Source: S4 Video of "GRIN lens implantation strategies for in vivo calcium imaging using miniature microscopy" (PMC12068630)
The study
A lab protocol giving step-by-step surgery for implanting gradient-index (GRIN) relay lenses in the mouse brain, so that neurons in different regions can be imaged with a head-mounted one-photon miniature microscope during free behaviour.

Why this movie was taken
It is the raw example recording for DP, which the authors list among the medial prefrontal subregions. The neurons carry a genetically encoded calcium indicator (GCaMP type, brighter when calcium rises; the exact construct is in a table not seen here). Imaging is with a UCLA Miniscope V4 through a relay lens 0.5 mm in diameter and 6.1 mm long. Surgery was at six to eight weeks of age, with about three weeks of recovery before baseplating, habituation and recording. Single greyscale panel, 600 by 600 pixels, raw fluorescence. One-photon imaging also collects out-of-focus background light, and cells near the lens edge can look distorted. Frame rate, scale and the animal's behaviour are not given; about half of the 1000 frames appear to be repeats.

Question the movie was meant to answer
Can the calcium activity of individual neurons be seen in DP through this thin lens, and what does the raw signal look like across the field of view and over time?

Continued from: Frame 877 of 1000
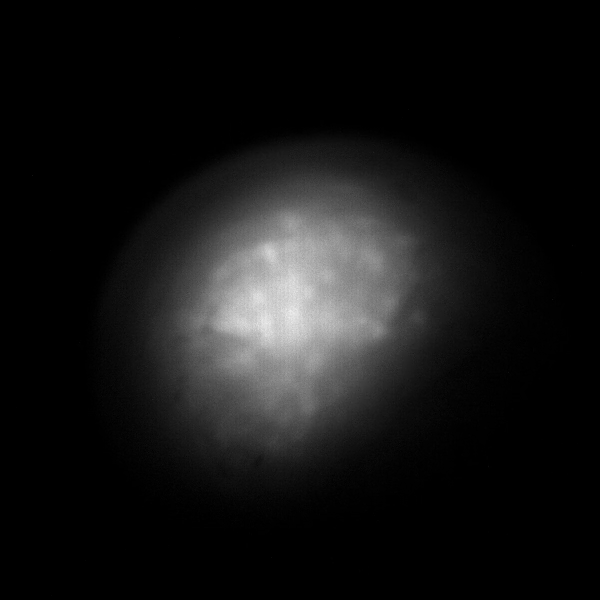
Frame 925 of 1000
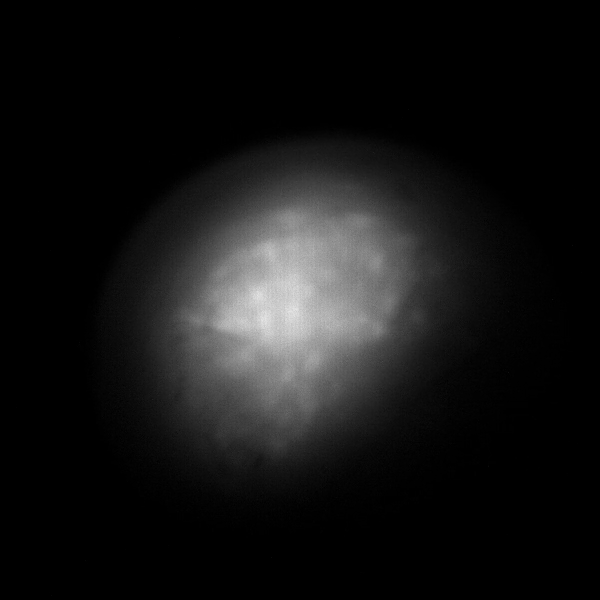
Calcium is clearing from the elongated DP neuron beyond the dominant soma, while cells elsewhere begin to fire. The elongated body fades gradually and loses its bright core, and the flank neuron sinks almost into the haze, as expected if pumps and exchangers now outpace calcium entry. The margin cell beyond the elongated body peaks near frame 885 and then declines smoothly, and the spot beside the flank neuron does the same more weakly. Rise followed by gradual decay in each, while the tissue stays displaced, fits brief firing better than a focus change.

On the patch's opposite side a small cell strengthens and persists. Its larger neighbour, the soma just outside the patch, gains only slightly. A broader body builds at the labelled field's outer margin beyond the oval body, where a broad spot had been active around frame 425. A cell at the narrow end of the field also starts to rise. The dominant soma regains a little contrast, perhaps from renewed firing or less surrounding haze.

At the end the oval body looks more compact: the side nearer the margin dims while the other side brightens slightly, so a second, overlapping cell may be emerging as the first clears calcium. A small focus change could also contribute.

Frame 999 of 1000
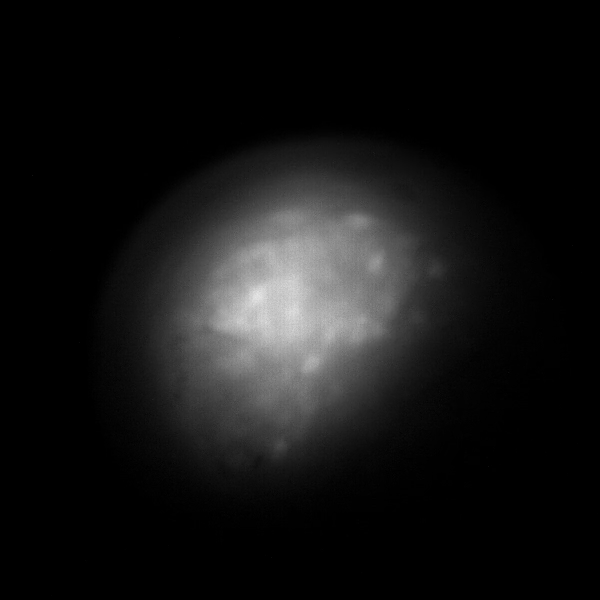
Several DP neurons are raising calcium as the recording ends, while others finish clearing theirs. The soma just outside the patch, on the side opposite the elongated body, is weak at first, then builds from mid-interval into one of the clearest cells; its smaller neighbour fades into haze. The dominant soma regains a little brightness, so it may be firing again. The elongated body and the lower neuron sink toward background.

The oval body strengthens early, peaks near frame 970 and eases slightly. Its brightness lies to one side of the soma active around frame 855, so an overlapping second neuron is probably firing. The broader margin cell continues the rise it had already begun and peaks near frame 985. The cell at the narrow end also keeps building, and a faint cell near the field's edge across the darker zone climbs to the end. Later a soma-like body reappears along the patch's flank.

Most of these sites had shown earlier transients, so the same neurons are being used again. A focus change could sharpen several peripheral cells at once, but staggered gains and opposite changes among neighbours favour cell-specific calcium. Over the whole movie, single DP neurons can be followed, though haze, overlap and movement leave weak transients uncertain.

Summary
DP pyramidal cells and interneurons admit calcium when they spike. GCaMP reports that calcium, and pumps and buffers then clear it, so each soma's brightness is a slow, indirect trace of firing. At frame 1 about a dozen probable somata stood out from pooled out-of-focus fluorescence. The isolated soma was already rising and the distant pair falling, and by frame 137 about fifteen sites had faded while others rose at different times. A patch soma and one just outside the patch peaked near frames 245–250. The dominant soma climbed steeply from about frame 365, peaked near 465 with its core clipped, and faded as outer cells took over. The lower neuron and far-end soma rose from about 545 to 705, and the elongated body fired near 635 and again, with the flank neuron, near 800. A margin cell peaked near 885. By 999 the oval, broad margin, narrow-end and edge cells were bright. The lower neuron is probably the patch soma from about 245. The soma outside the patch and the oval body each seem to be two overlapping cells. Tissue shifts of a few pixels, less than a soma (near frames 11, 215, 549–573, 613 and 873), probably altered focus too.

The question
The movie answers this favourably, with limits. Individual DP neurons can be followed by eye: the dominant soma, the elongated body and the flank neuron each rise and fall while neighbours hold or change oppositely, which shared motion or bleaching cannot easily produce; whole-field brightness ends within about 2% of where it began. After aligning the frames and subtracting nearby haze, more than thirty sites show their own rises or falls. The raw signal is strongest over the central patch, where haze hides resting cells, and peripheral cells are dimmer and sometimes blurred. Over time it consists of staggered, slow changes with occasional shared shifts. Weak transients and overlapping cells remain uncertain. There is no time scale, and nothing in the images verifies that the tissue is DP.

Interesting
1. Many DP neurons are active repeatedly. The soma between the patch and the distant cells peaks near frames 165, 330, 540, 720 and 787; the outer-margin cell near 315 and 519; the edge cell near 385 and 605, then rises again to the end; the elongated body near 635 and 810. The repeated outlines match closely, so I am fairly confident these are the same cells. Whether they form recurring ensembles is unknown. Test: register cells across sessions and compare recurrence with shuffled traces.

2. Rises last from about 20 to over 100 frames, and many falls have time constants of roughly 50–200 frames. The study's PrL and IL movies change about as slowly per frame, so this is probably not special to DP. In sensory neurons a single spike reported by GCaMP6s decays with a time constant of about 0.7 s (PMC5898788), so sustained firing, a slow indicator or a high frame rate could each contribute. Test: obtain timestamps and construct, then record spikes with GCaMP in DP slices.

3. Cells seem to take turns, but this need not mean competition. Average correlation between cells' changes is no different from chance when their traces are shifted at random, although the number rising at once is slightly steadier than chance. Independent firing could explain most of it. The exception is the opening, when many cells fade together; they may have been driven just before the recording, for example by handling or the start of a behaviour. I am unsure, because haze subtraction can distort neighbours. Test: record the minutes before and after handling, extract background-corrected traces, then silence interneurons while tracking behaviour and body temperature.

